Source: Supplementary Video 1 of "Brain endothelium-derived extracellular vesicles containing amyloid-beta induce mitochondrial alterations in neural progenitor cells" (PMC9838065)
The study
The authors treat human brain endothelial cells (line hCMEC/D3) for 48 h with 100 nM amyloid beta (Aβ40) or with PBS as vehicle control, isolate the EVs released into the medium, and test what these EVs do to neural progenitor cells.

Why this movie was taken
It is part of the basic characterization of the isolated EVs by nanoparticle tracking analysis on a Nanosight NS300 (screen gain 11, detection threshold 5). EV pellets were resuspended and diluted 100-fold in sterile-filtered PBS. No cells are in view; this is a particle suspension, in a single greyscale panel. The method detects particles by the light they scatter; no fluorescent marker is mentioned for it. Captures were 15 s each, five per sample; no clock or scale bar is printed. Unsure: whether this file is the PBS-control or the Aβ40 sample (two such videos exist, and neither is labelled).

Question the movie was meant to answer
Can individual particles be detected and followed in the EV suspension, and how do they move?

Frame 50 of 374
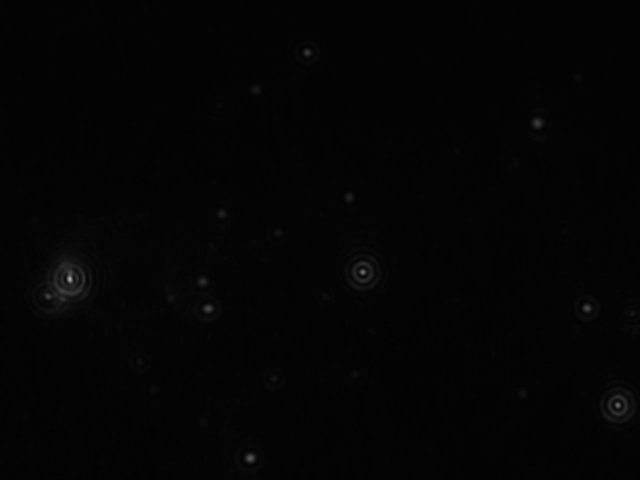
Brain endothelial cells line the capillaries of the blood-brain barrier and release membrane-bound vesicles carrying proteins, lipids and RNA. Some vesicles bud from the plasma membrane, while others, the exosomes, are released when multivesicular bodies fuse with it. Neighbouring cells such as neural progenitors can take them up, so the study asks whether amyloid beta changes this message. Here the vesicles are already separated from their hCMEC/D3 parents and suspended in PBS. With no cells or motors acting on them, they should move by Brownian motion, smaller ones diffusing faster, plus any shared drift of the fluid. Tracking converts each particle's diffusion into a hydrodynamic diameter.

At this moment the suspension is sparse: roughly twenty particles are well separated, as individual tracking requires. Their scattering varies widely, from barely detectable spots to a few intense, ringed ones, which suggests a mixed population, since scattering rises steeply with size; the rings are diffraction, enhanced by defocus, not vesicle structure. The strongest scatterer has fainter particles beside it, either a loose cluster or a chance overlap in depth. Scattering alone cannot separate vesicles from protein aggregates or lipoproteins, nor reveal whether the parent cells received Aβ40. One frame cannot show motion.

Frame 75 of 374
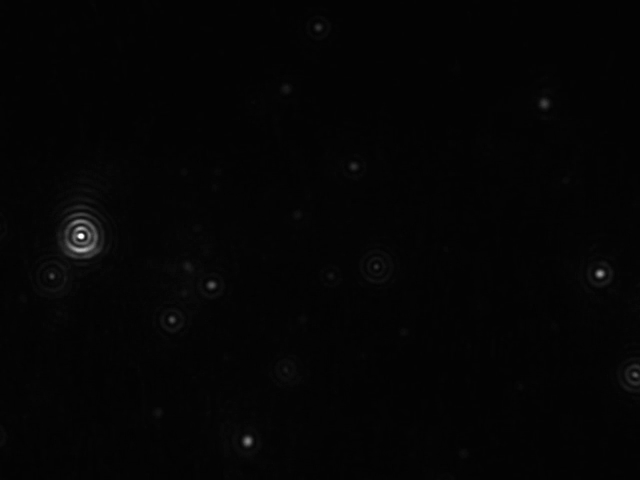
The vesicles are now seen to move in two ways at once: the fluid carries them together, and each also wanders on its own. Over about one second (if the file is one 15 s capture), most particles that can be followed rise and shift to the same side, on average about half as far sideways as upward, so a shared flow carries them obliquely. The frames do not show its cause; air bubbles or a leaking chamber are known sources of drift (PMC3760643). They move by unequal amounts and a few go the other way, as expected from independent Brownian kicks. Drift must be subtracted before diffusion can give size, and one second is too short to rank particles by eye.

The strongest scatterer and its main companion separate to nearly twice their starting distance, so chance proximity now fits better than a lasting cluster. Both flicker from frame to frame, too fast for travel in depth, and the strongest one keeps the same ring spacing while its core twice splits briefly in two. An irregular particle turning in the beam, or two particles overlapping, fits better. The ringed particle near mid-field instead dims steadily, probably by diffusing out of focus or out of the brightest light, so the brightness range I linked to mixed sizes partly reflects position.

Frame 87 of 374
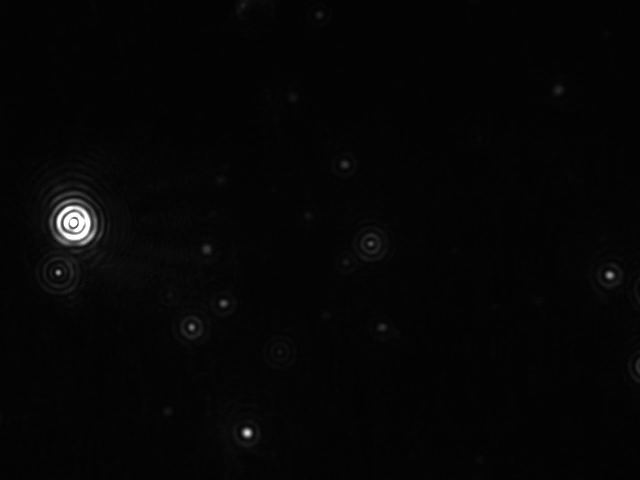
The vesicles now show their random motion more clearly than their shared drift, because the interval is short. Over this roughly half second, neighbouring particles move in different, even opposite, directions, although on average they still rise and move to the same side at about the earlier rate. Diffusive displacement grows with the square root of time while drift grows in proportion to it, so Brownian steps stand out over short intervals without any slackening of the flow.

The strongest scatterer dims, brightens, dims again and then flares to saturation, while steadier particles nearby show that the illumination is not flickering. Its core briefly splits in two, then looks stretched along different axes. Tumbling of an irregular particle, perhaps joined vesicles or a protein aggregate, fits this well, although two unattached particles overlapping in depth remain possible. Such a particle would yield one size for the whole assembly, not for a single vesicle.

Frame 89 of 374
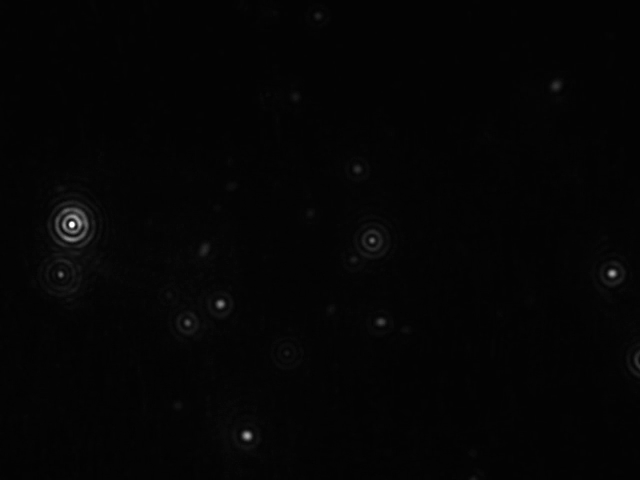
The particles now vary in scattering within a few hundredths of a second, too fast to be explained mainly by travel in depth. The strongest scatterer falls from saturation to a compact core with almost the same ring spacing, so its depth has probably changed little. Its companion nearly vanishes and then reappears close to the same place. Tumbling fits both: rotational diffusion slows with the cube of size, and particles several hundred nanometres across would reorient on about this timescale. Interference between light from the two neighbours could also dim the companion. Other particles brighten or dim out of step, while one low in the field changes much less, arguing against laser flicker.

Translation remains largely random. One faint particle jumps sideways and is briefly smeared along its path, probably because it moved during the exposure, while some stronger scatterers barely shift. Small particles should step farther, but two steps cannot establish size.

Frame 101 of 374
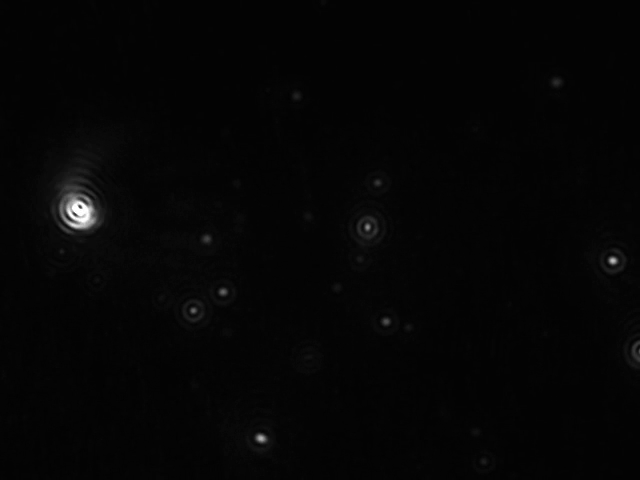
The suspended particles keep diffusing over roughly half a second, with the shared drift continuing beneath their separate random steps. Most rise and move to the same side, but one just above mid-field moves the opposite way and others mainly sideways. The strongest scatterer's companion first draws closer and then partly retreats, which fits neighbours moving independently better than a rigid pair.

The strongest scatterer flares for three frames, dims sharply, recovers, and then flares again into an oblique, saturated core with fringes fanning to one side, while its ring spacing had stayed almost unchanged. An irregular particle turning in the beam remains plausible, but saturation prevents reading its true shape.

The companion repeatedly almost vanishes and returns along the same path. A distant particle near the upper corner also peaks every four or five frames, but one frame after the companion rather than together with it. A laser flicker would strike both at once, so separate rotations that happen to keep a similar pace over three cycles fit better than a shared illumination effect.

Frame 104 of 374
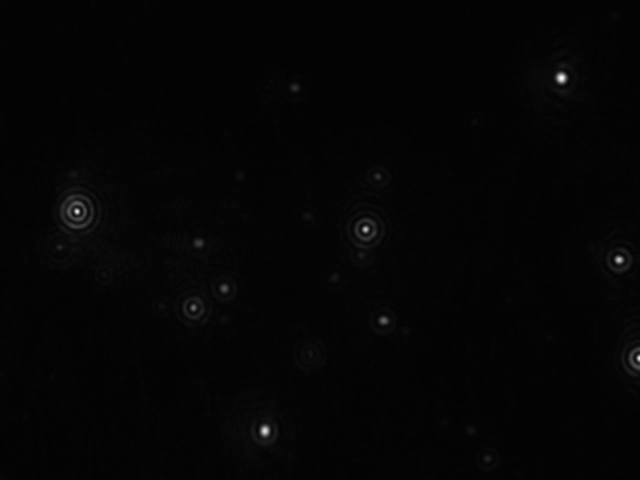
The particles' scattering changes independently over about a tenth of a second, while Brownian collisions and the shared flow keep moving them. The strongest scatterer loses its oblique core within one frame, forms nearly symmetric saturated rings, then dims stepwise to a compact spot with similar ring spacing. An irregular particle turning through a strongly scattering orientation fits this better than travel in depth, though interference with a close neighbour remains possible: a faint spot now lies just above it, roughly where the fringes had fanned out.

The particle near the upper corner stays dim and then flares, whereas the strongest scatterer's companion almost vanishes and returns, so they no longer keep a similar pace, as expected of unrelated particles. In the close pair below, one member flickers while the other stays steady, again pointing to particle-specific causes.

Most particles rise together even over these three frame steps, while their sideways steps cancel out and one at the edge moves downward. Three steps are still too few to size any of them.

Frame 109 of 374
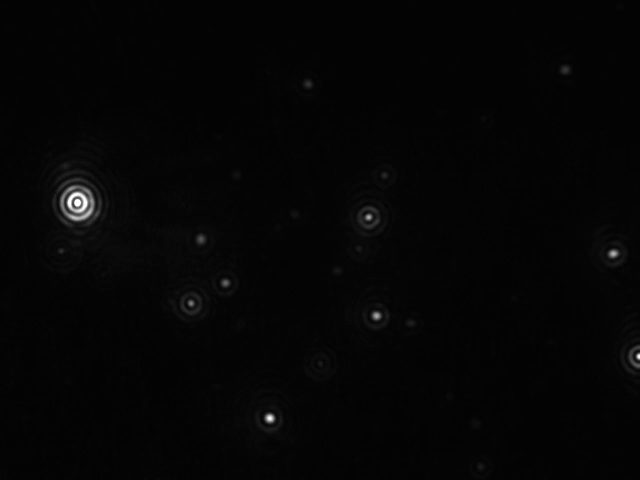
The vesicles keep diffusing over about a fifth of a second, and the shared upward drift continues beneath their separate steps: most particles rise, while at least three sink. The strongest scatterer rises as its companion sinks, widening their gap by roughly a third, further evidence against a rigid pair.

The strongest scatterer brightens, develops a slightly oblique core, dims for one frame and then flares to symmetric saturated rings. Their spacing hardly changes, so an irregular particle turning in the beam still fits better than travel in depth. The upper-corner particle brightens and dims almost every frame and is dim during the final flare, while the lowest strong scatterer stays steady, so the laser is not flickering. Such fast alternation may be undersampled by the camera, so its true rotation rate cannot be read, and rapid tumbling remains a guess. None of this identifies a particle as a vesicle.

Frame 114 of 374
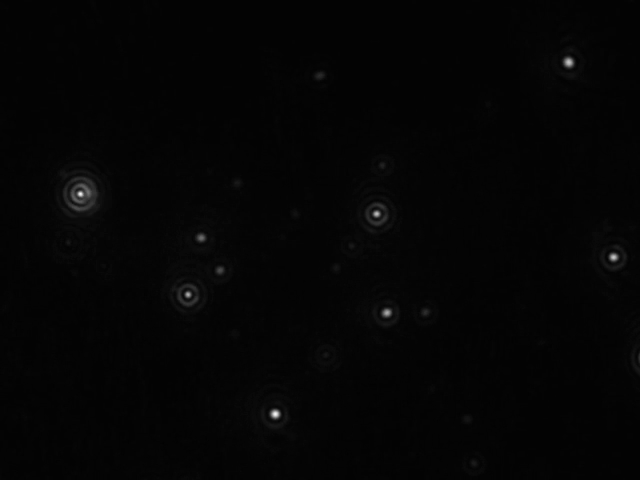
The shared upward drift now stands out over about a fifth of a second, while Brownian collisions still set each vesicle's sideways path. Nearly all the particles that can be followed rise or hardly shift; one near the field's edge sinks, and sideways steps go both ways. The strongest scatterer and its companion rise by similar amounts, keeping their gap. Shared flow can do this, so it does not revive the rigid pair.

The upper-corner particle brightens within one frame and then stays bright for five. That sustained brightness weakens my guess of constant rapid tumbling. The strongest scatterer keeps changing, through oblique and round saturated cores to a dim, lopsided pattern, its ring spacing little altered, still consistent with an irregular particle turning. The mid-field ringed particle briefly smears along its sideways step, probably from motion during exposure rather than shape. Another particle is leaving the field, cutting its track short; short tracks yield less certain sizes.

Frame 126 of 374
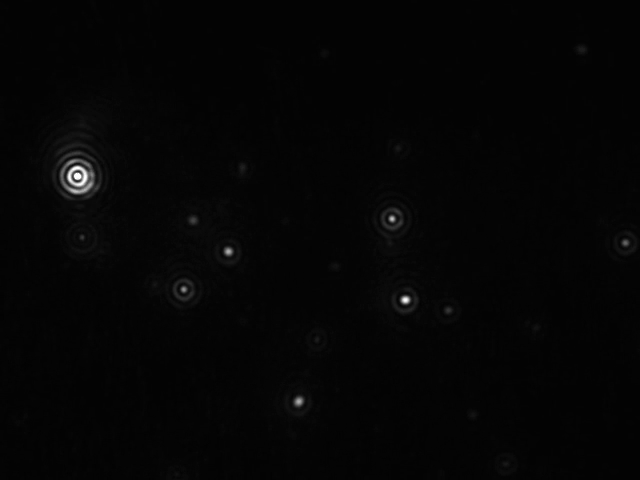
The drift carries most vesicles up and to one side over about half a second, the same oblique direction as before and clearer over this longer interval, while collisions keep scattering their individual paths. The ringed mid-field particle rises and then sinks against the current, and the close pair draws together before separating, so neither behaves as fixed cargo of the flow or as a bound unit. The edge particle has left, ending its track.

The upper-corner particle's long bright spell gives way to dim and bright frames in quick alternation. It almost vanishes, regains about ten times the light in the next frame and dims again, which fits irregular reorientation better than loss of depth. The lowest strong scatterer, steady until now, briefly stretches along its path, probably from motion during exposure, and ends dimmer.

The strongest scatterer flares to saturation with extra fringes spreading above it. Its faint upper neighbour is moving away as this happens, so interference between the two explains the flares less well than a single irregular particle turning. This object is a poor basis for a single-vesicle size.

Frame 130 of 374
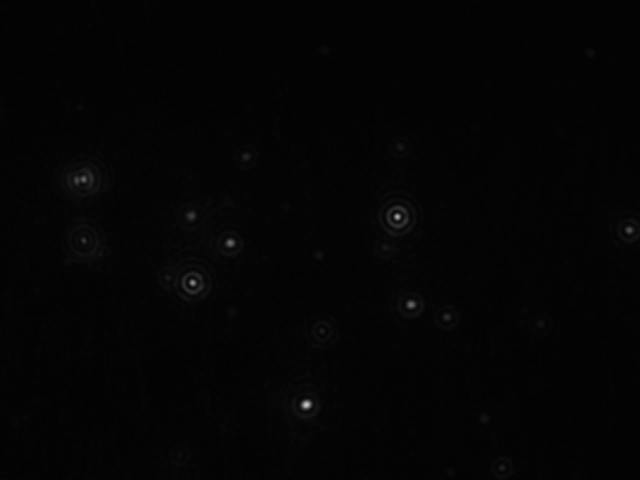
The strongest scatterer shows two cores again, as it has done briefly before, which suggests that light from different parts of one object is interfering. Over about a sixth of a second it flares further, dims to round rings, then doubles. In the last two frames the cores keep nearly the same positions and axis but swap which is stronger. Their spacing is about the same as between its diffraction rings and as in the earlier doublings, so the optics probably set it and it is not the distance between two vesicles. A large, irregular assembly turning in the beam fits this, though two particles overlapping in depth remain possible.

The upper-corner particle brightens over three frames and almost vanishes in the next, again too abrupt for loss of depth. The companion nearly disappears every other frame, too fast for the camera to reveal its true rate.

The fluid still carries most vesicles to the same side, but vertical steps now split up and down, so collisions mask any remaining rise.

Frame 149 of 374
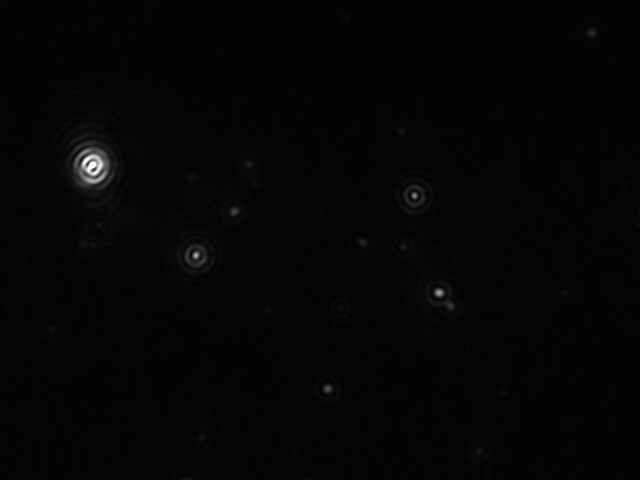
The shared drift carries nearly all the vesicles up and to the same side over about three quarters of a second, so the rise I said was masked by collisions shows again over this longer interval. Independent Brownian steps persist: one particle low in the field moves against the sideways drift, a faint one above mid-field sinks slightly, and two right of centre roughly halve their gap. If they cross, the software may merge or swap their tracks.

The strongest scatterer shows two cores again, at similar spacing but on a turned axis, then becomes lopsided, dims and flares into an oblique, saturated pattern. Free neighbours would probably have separated by now, so a large, loose assembly turning in the beam gains ground over chance overlap, although interference could mimic the cores.

The lowest strong scatterer dims midway and stays dim, unlike its earlier steady state, probably because it is leaving the brightest part of the beam. Another is exiting at the side edge, ending its track.

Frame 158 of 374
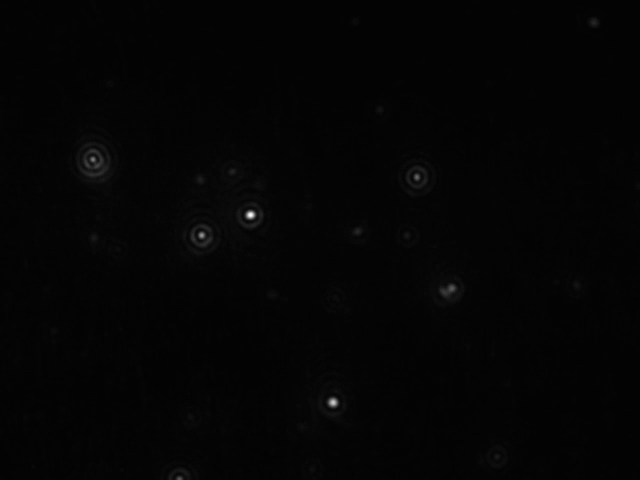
Two suspended particles right of centre now come close enough for their images to merge, as I warned. Over about a third of a second their gap shrinks by roughly half while the fainter one swings from one side of the other to the opposite side. The gap and axis change together, so they are probably passing at different depths or meeting by chance. Attachment cannot be excluded, and software could count them as one larger particle.

Most particles still rise and drift the same way, yet two low in the field sink and a faint one above mid-field moves against the sideways flow, showing independent diffusion.

The lowest strong scatterer recovers its brightness and keeps it, so my idea that it was leaving the beam looks wrong. The strongest scatterer passes through striped, round and double-cored patterns before dimming to faint rings of similar spacing, which keeps a turning assembly or interference between neighbours possible.

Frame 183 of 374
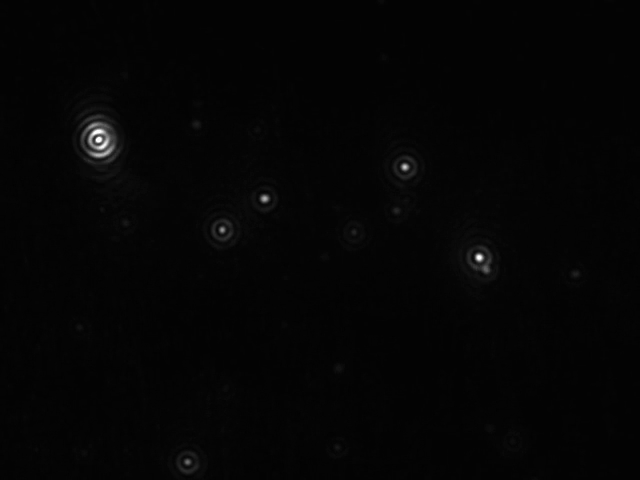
The vesicles keep turning over within the observed volume as drift and diffusion carry them in and out. Over about one second, the upper-corner particle flickers and then crosses the upper edge, ending its track, while a ringed particle rises fully into view from the lower edge. The lowest strong scatterer fades over the second half of the interval to a faint spot and does not recover. I rejected its departure from the beam too quickly: this sustained loss fits diffusion in depth out of the light, although slow reorientation is possible.

The close pair right of centre merges, then shows a faint partner again, first on one side and then the other, while both travel up and sideways. Staying close favours loose association, but so quick a switch would be hard for a large rigid pair, so chance neighbours remain plausible.

The strongest scatterer flares, dims, doubles its core and flares again, without settling whether it is one assembly or two particles.

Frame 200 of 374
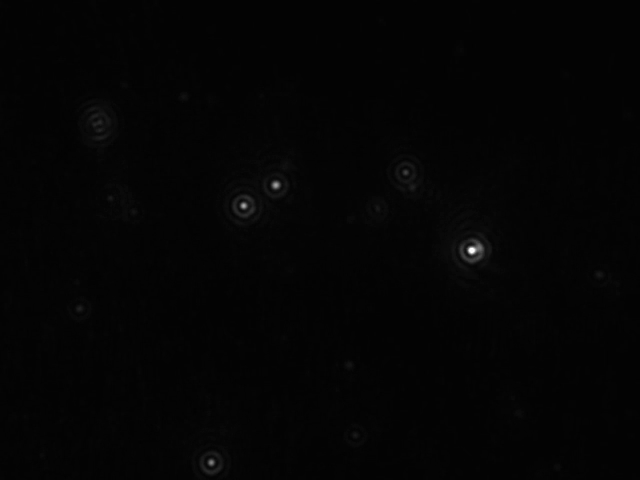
The close pair right of centre still looks more like two independent vesicles or particles passing than a joined unit. Over about two thirds of a second the gap first widens a little, then closes until the two cannot be resolved, and the faint partner reappears on one side and finally on another. As a whole the pair lags behind the sideways drift of most other particles. Attachment cannot be excluded while their images overlap.

The strongest scatterer dims, shows two cores, forms one round core, doubles again with similar spacing on a turned axis, then fades to striped fringes. Doubling has now recurred for almost six seconds, far longer than free neighbours would normally stay together, so one assembly becomes likelier; the constant spacing and the stripes suggest that interference between its parts shapes the pattern.

Diffusion continues elsewhere: the two mid-field scatterers close about a quarter of their gap, the low ringed particle rises then sinks while drifting sideways, and a faint upper particle moves against the sideways flow. The upper-right ringed particle fades and stays dim, perhaps leaving the brightest light.

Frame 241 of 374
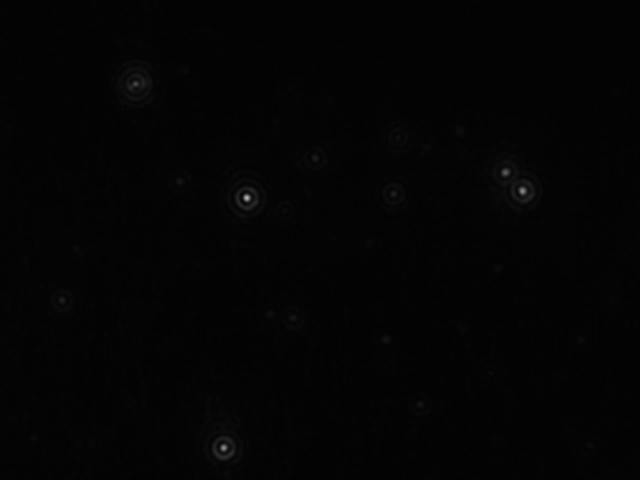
Independent diffusion now separates neighbouring particles that had travelled together. Over about 1.6 seconds, the close pair right of centre resolves into two scatterers whose gap opens, shrinks and reopens beyond the inner ring as both rise and drift sideways. Tilting could change a rigid pair's apparent gap, but independent particles explain such a wide separation more simply.

The two mid-field scatterers keep their spacing for about half the interval and then roughly double it, so brief co-travel is weak evidence of binding. One flickers repeatedly before staying dim. The scatterer that was strong and lowest early on fades smoothly to little more than a hundredth of its former light yet can still be followed, which fits slow travel out of the brightest light better than tumbling.

Most particles still rise and drift the same way, but a faint one at the opposite side moves against the sideways current. The upper-right ringed particle fades further, consistent with diffusion out of the brightest light, and another crosses the side edge, ending its track.

The strongest scatterer shows a single core with round rings, dims, then doubles obliquely again, still favouring a turning assembly without proving one.

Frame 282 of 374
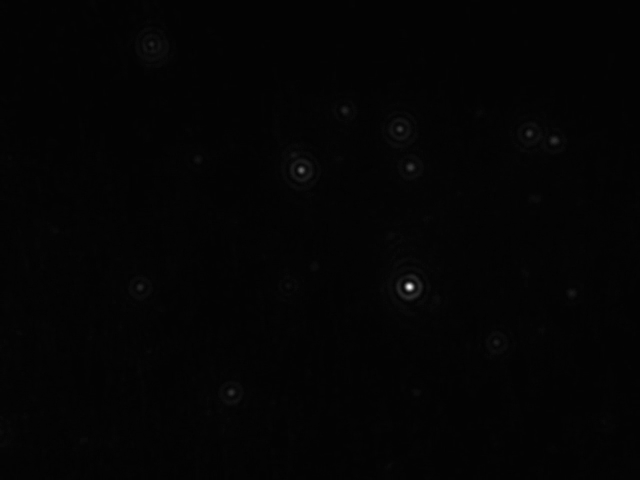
The vesicles and any co-isolated particles keep exchanging between strongly and weakly lit parts of the sample. The scatterer that was strong and lowest early on, and had faded almost to nothing, brightens again: it gains about fiftyfold within roughly two thirds of a second and becomes the most intense scatterer present. Its unbroken track and its sustained fall and recovery probably reflect movement out of and back into stronger light or focus, so one particle's brightness is a poor guide to its size. The low ringed particle fades late in the interval, and the former strongest scatterer, after flaring twice and doubling its core once more, dims and stays faint, through loss of light or an unfavourable orientation.

The upper-right ringed particle recovers its scattering, so the departure I inferred was not permanent.

The fainter of the two scatterers near the side edge swings over its neighbour to the far side in about a quarter of a second, while their gap shrinks by about a third and then partly reopens, which again argues against a rigid bond. Nearly all tracked particles rise, but their sideways travel ranges from large to almost none, as expected from shared drift plus Brownian steps.

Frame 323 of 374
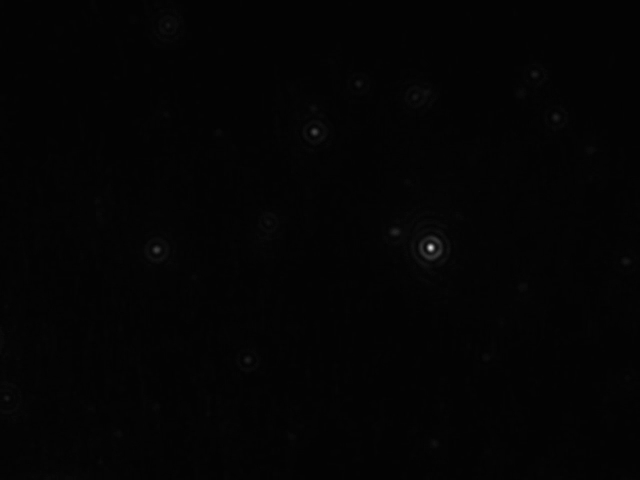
Diffusion now separates small from large steps: a faint particle travels roughly four times as far sideways as the strongest scatterer over about 1.6 seconds and closes more than half the gap between them. Both share the drift, so the excess fits faster diffusion of a smaller particle, though uneven flow at different depths could add to it, and only a long, drift-corrected track would give its size.

The strongest scatterer stays intense with a round core and rings, dimming only at the end. Unlike the former one, it shows no doubled core, so it is probably compact or nearly spherical, but that does not make it a vesicle.

Two particles above it approach steadily while their axis turns, fading until their images overlap. The side-edge pair instead swings together and apart, ending farther apart. Close approach therefore remains poor evidence of binding.

Nearly all tracked particles still rise and most drift to the same side, but one faint ringed particle moves against the sideways current.

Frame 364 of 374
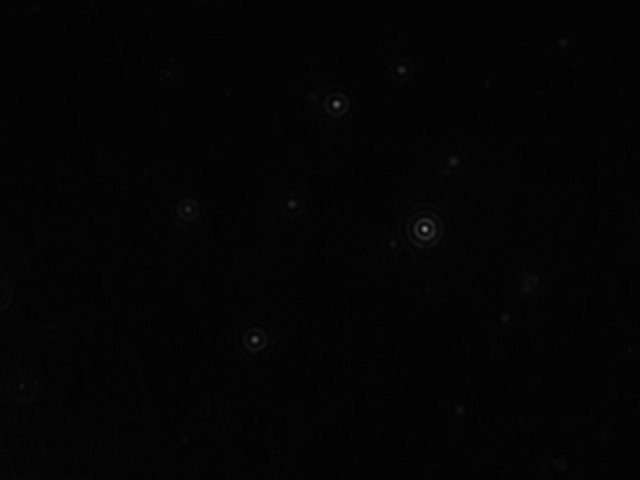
Diffusion separates a brief neighbour from the strongest scatterer, which argues against binding. Over about 1.6 seconds, the faint particle that was closing in rises past it and ends above and to its far side, while the strong one shifts only slightly. This larger displacement still suggests a smaller particle, though some may reflect faster local flow. Another faint particle approaches from below.

The strongest scatterer's core stretches in several single frames along different axes and is round between them. The stretches lie close to its direction of travel and come in frames when it moves nearly twice as far as usual, so motion during exposure explains them and they give no evidence of an irregular shape.

The overlapping pair near the top also comes apart: the fainter member passes across its ringed neighbour and moves off with the sideways drift, so they were two particles crossing and not one joined object. The ringed member then fades. The low ringed particle brightens and then partly dims. The drift still carries most particles upward and largely to one side, and one leaves at that edge, ending its track.

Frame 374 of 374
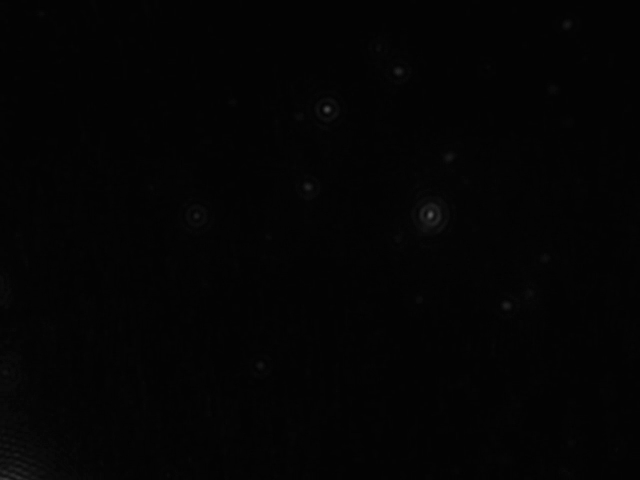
Over this last roughly 0.4 s, independent Brownian steps again outweigh the shared drift, as they should over so short an interval. Several particles rise, but the low ringed one sinks farther than most others move and two ringed ones sink slightly, while sideways steps go both ways. The low one fades to a faint spot as it sinks, probably leaving the strongest light. Two faint scatterers near the side edge, blurred together at first, roughly double their gap, as unbound neighbours would.

The strongest scatterer keeps a nearly round core and stretches mainly in the last frame. Larger steps have blurred it in the same way before, so one stretched image does not show an irregular shape. A faint neighbour has come close beside it, and interference between the two is also possible. Fringes strengthen at the lower corner, perhaps scattered by a large particle outside the field.

Overall, individual particles can be followed and move by diffusion plus drift, but tracks are often cut short. The movie cannot prove that they are vesicles or reveal any Aβ40 effect.

